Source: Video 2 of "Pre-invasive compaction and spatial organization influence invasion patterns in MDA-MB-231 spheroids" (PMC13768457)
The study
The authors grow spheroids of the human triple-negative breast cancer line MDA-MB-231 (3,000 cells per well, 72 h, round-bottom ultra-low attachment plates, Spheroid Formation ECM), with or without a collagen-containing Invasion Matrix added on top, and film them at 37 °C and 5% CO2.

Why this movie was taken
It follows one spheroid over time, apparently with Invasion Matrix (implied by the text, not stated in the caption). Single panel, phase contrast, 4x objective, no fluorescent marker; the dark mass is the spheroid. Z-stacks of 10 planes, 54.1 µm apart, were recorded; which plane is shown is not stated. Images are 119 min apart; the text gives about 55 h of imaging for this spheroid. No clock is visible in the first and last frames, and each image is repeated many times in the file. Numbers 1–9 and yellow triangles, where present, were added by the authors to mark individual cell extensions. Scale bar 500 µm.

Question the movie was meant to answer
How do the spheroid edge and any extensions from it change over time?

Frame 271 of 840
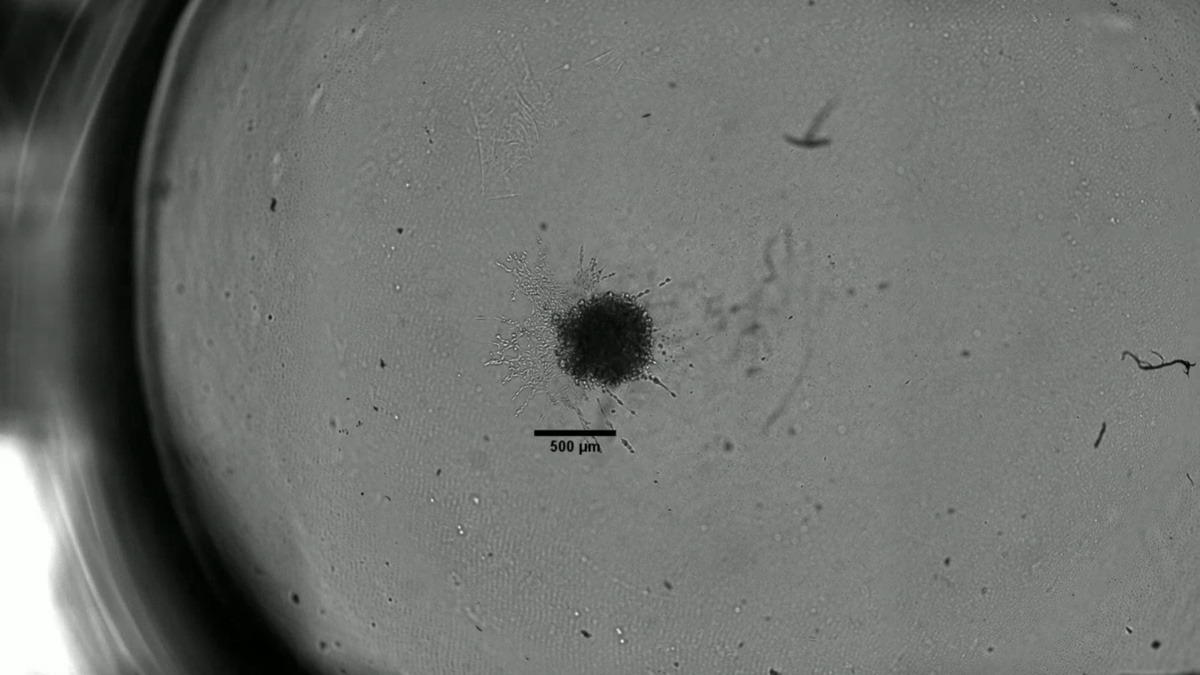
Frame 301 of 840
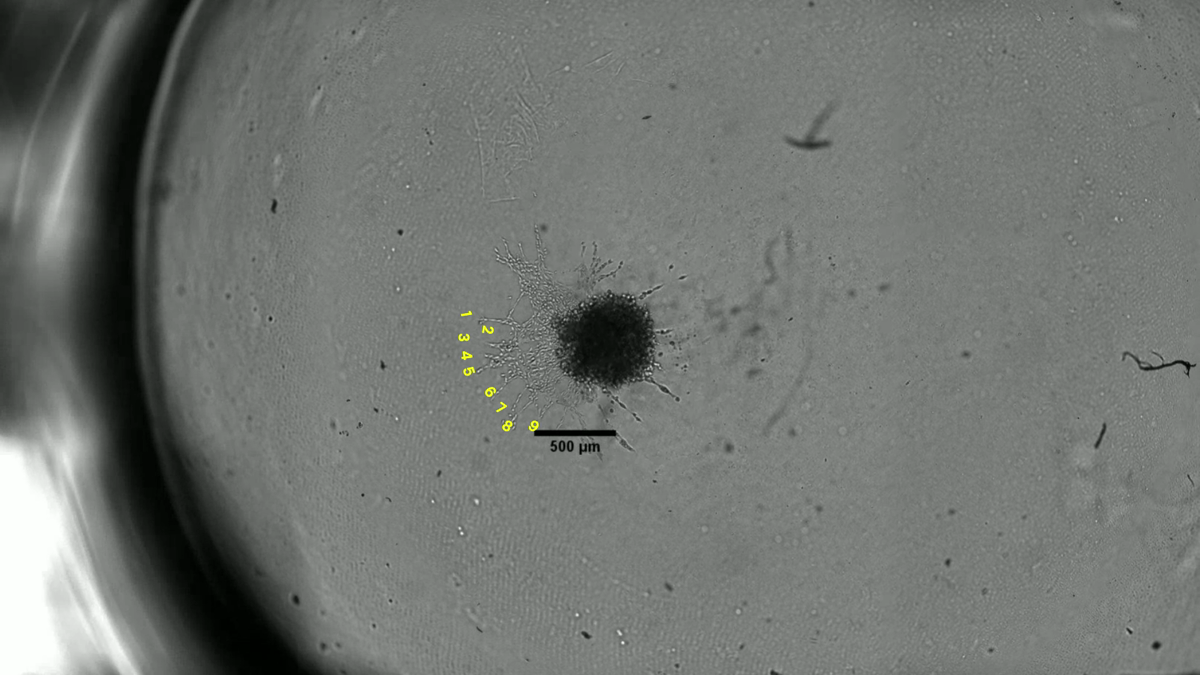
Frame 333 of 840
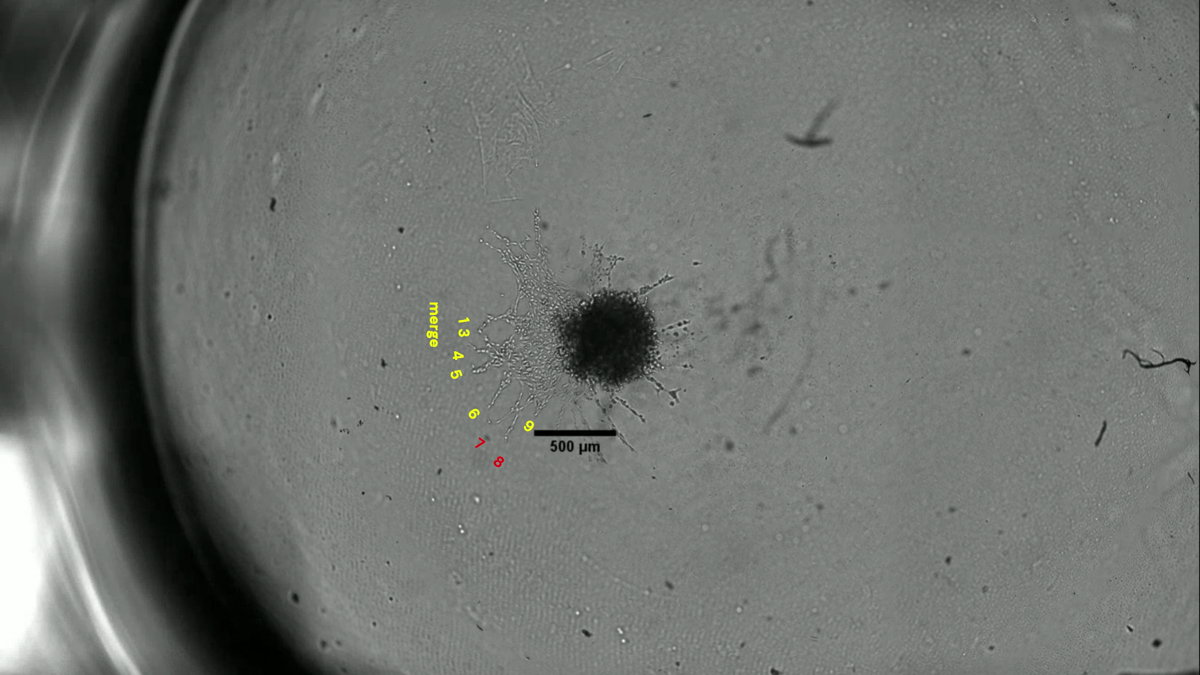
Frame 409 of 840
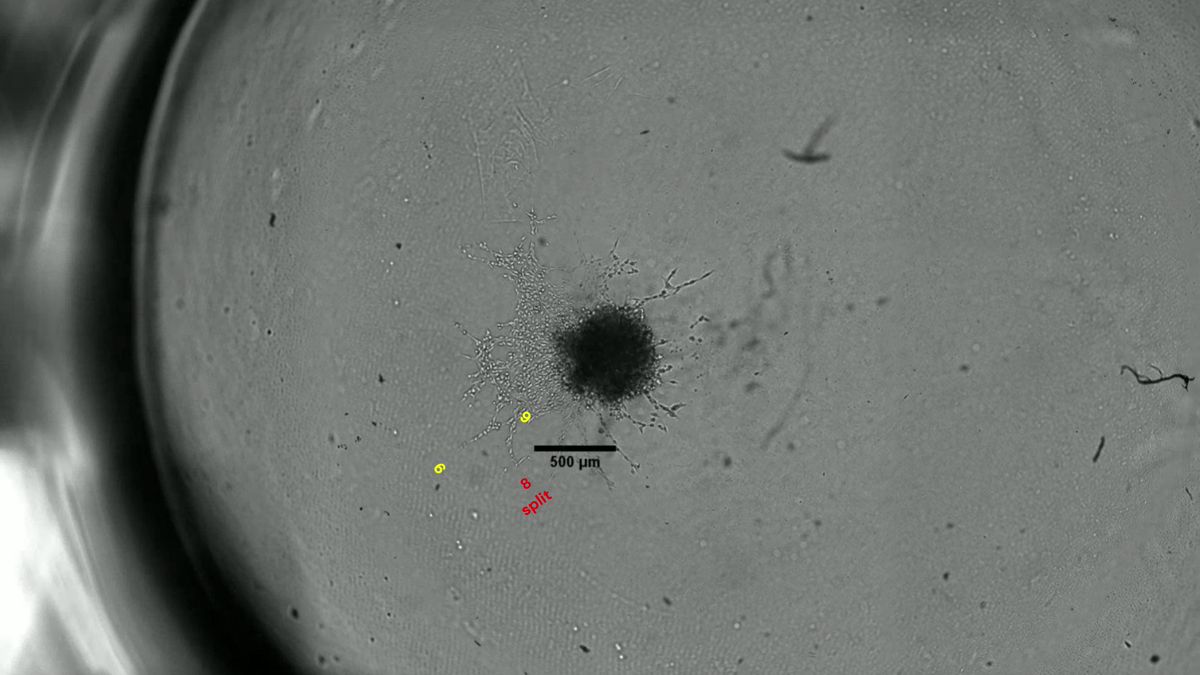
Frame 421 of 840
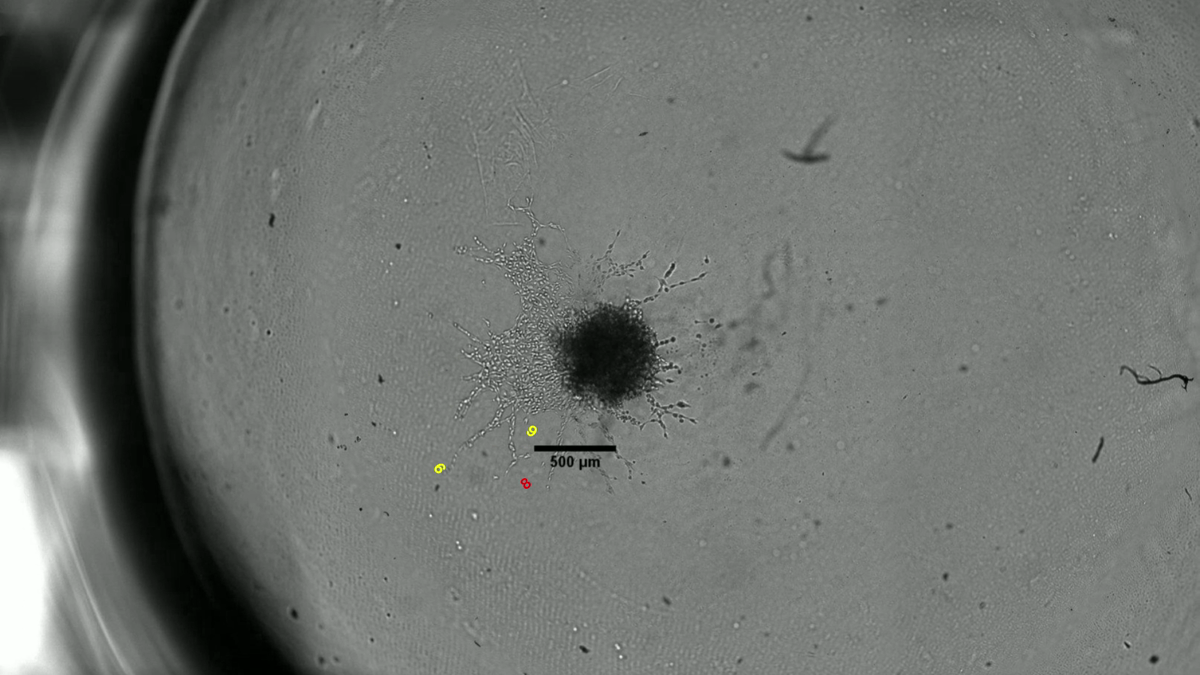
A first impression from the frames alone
One distant particle travels inward and speeds up while its distant neighbours stay still. Measured in the notes: it moves some 320 µm toward the spheroid, nearly all after about 18 h, with its fastest approach in the last 4 h, while other distant debris does not. Established: contractile cells in fibrous collagen transmit force over long distances along aligned fibres. Inference: the particle may sit in matrix linked to the network by a tense fibre tract, while the still debris lies on the plastic. The selectivity is the odd part; a single particle could also be a migrating cell or loose debris carried by flow.

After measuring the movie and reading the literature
Distant debris reeled in as matrix is pulled
In one film, a dark speck more than a millimetre from a breast-cancer spheroid moves about 0.33 mm inward, faster as invading cells draw near, and small specks beside it move too, which fits the matrix displacement the authors already report rather than a specially selected particle.

Tests not available come first: no nuclear dye, beads, depth series or drug was recorded, so what the particle is, its depth and the force that moves it are untested. It is one particle in one spheroid, in one plane.

Cells in a fibrous gel pull on it, and anything stuck in the gel is dragged along. The first reader noticed one dark particle far from the spheroid moving inward while other distant debris seemed still.

The movement is real. After stage jumps are removed, the particle goes from 1176 to 846 µm beyond the initial rim. Only 4 of the 330 µm fall in the first 18 h. The rate reaches 16.6 µm/h in the last 6 h. It keeps its size, contrast and shape and slowly turns, as inert debris would.

The selectivity is half right. Of 71 complete tracks of conspicuous distant marks, only 2 move more than 60 µm, the particle included. But small faint specks move: 8 of 8 usable specks, which I chose as likely movers, go inward. Two beside the particle shift (+24, -17) and (+20, -14) px while it shifts (+24, -12), and the kymograph shows parallel paths. A second tracker gave smaller shifts for these two, with poor scores; the image sheet supports the larger ones. Most marks around the particle stay still. Two blurred ones are passed by moving specks, so still marks probably lie at another depth; that is inference.

Onset tends to come later with distance, with one inversion in nine marks and a threshold near noise. The particle speeds up as the cell network nears. A cell-like object is within about 75 µm by image 22, so direct pulling may add to the late movement; about 130 µm was covered earlier, with the nearest visible cell about 200 µm away.

In other spheroids the effect appears in 1 of 3: a bent fibre in Video 4 moves in by 135-214 µm. Video 3 did not show it by my measure, and Video 5 is not a valid test, because my tracker missed the authors' landmark.

The best reading is regional matrix displacement carrying embedded debris. The paper is built on this: it tracks 'matrix granules', reports movement beyond 500 µm at a mean of 2.9 µm/h with Invasion Matrix, and shows a landmark that moves only after protrusions emerge nearby. It does not describe this particle. Similar gel movement is published for other spheroids (PMC4896628; PMC7192581). What remains is an unplotted, more distant example of a reported effect.

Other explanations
Direct pulling by isolated or front cells: about 10% as the main cause, about 40% as a contributor from image 22 on. FOR: a cell-like object is about 75 µm away by image 22 and cells are at the particle by image 27. AGAINST: about 130 µm was already covered by image 20, with the nearest visible cell about 200 µm away.
Private tense fibre tract to this particle: about 5%. FOR: target is one of only 2 of 71 conspicuous marks that moved >60 µm. AGAINST: specks on both sides move; no tract is seen.
Migrating cell: about 3%. FOR: elongated, directed. AGAINST: still for 18 h, constant size, contrast and shape; no nuclear dye, so not excluded.
Loose debris in flow: about 2%. AGAINST: smooth motion, inward from different sides.
Stage or stitching drift: <1%. AGAINST: control median 2.9 µm.

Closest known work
Nearest: PMC13768457 (source, opened): same assay, debris-landmark method, and inward, regional, delayed movement. Left as new: only an unplotted example farther out and faster late (16.6 µm/h against a mean of 2.9, though mean and late rate are not like for like; this particle averages about 6 µm/h).
PMC4896628 (opened passages): CT26 spheroids in collagen I; bright-field PIV, illustrated with a dark particle moving to the spheroid; contraction speed rises then falls; no contraction seen at about 300 µm. Differs in gel, cells and range.
PMC7192581 (opened passages): tumour spheroids in collagen with beads; nearly radial inward field, slow decay at high pressure, long-range force. Differs in pure collagen and no advancing-front analysis that I read.
PMC11069407, PMC7854660: abstract openings only, far-field matrix contraction and label-free imaging of deformation.

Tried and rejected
Stage drift. Loose template tracking gave many spurious inward tracks near cells. Strict tracking lost small moving specks and so favours the selectivity claim. Speck C jumped; the late parts of p481, p313, p355 and B are unreliable (B and p313 reverse at the end); blurred mark (155,714) is contaminated by cells after image 23. Video 4 tracks of 238 and 212 µm, used in my first draft, lie on a straight line and are withdrawn; Video 3's 89 µm track lies on the authors' triangle and is withdrawn. Front measure misses isolated cells.

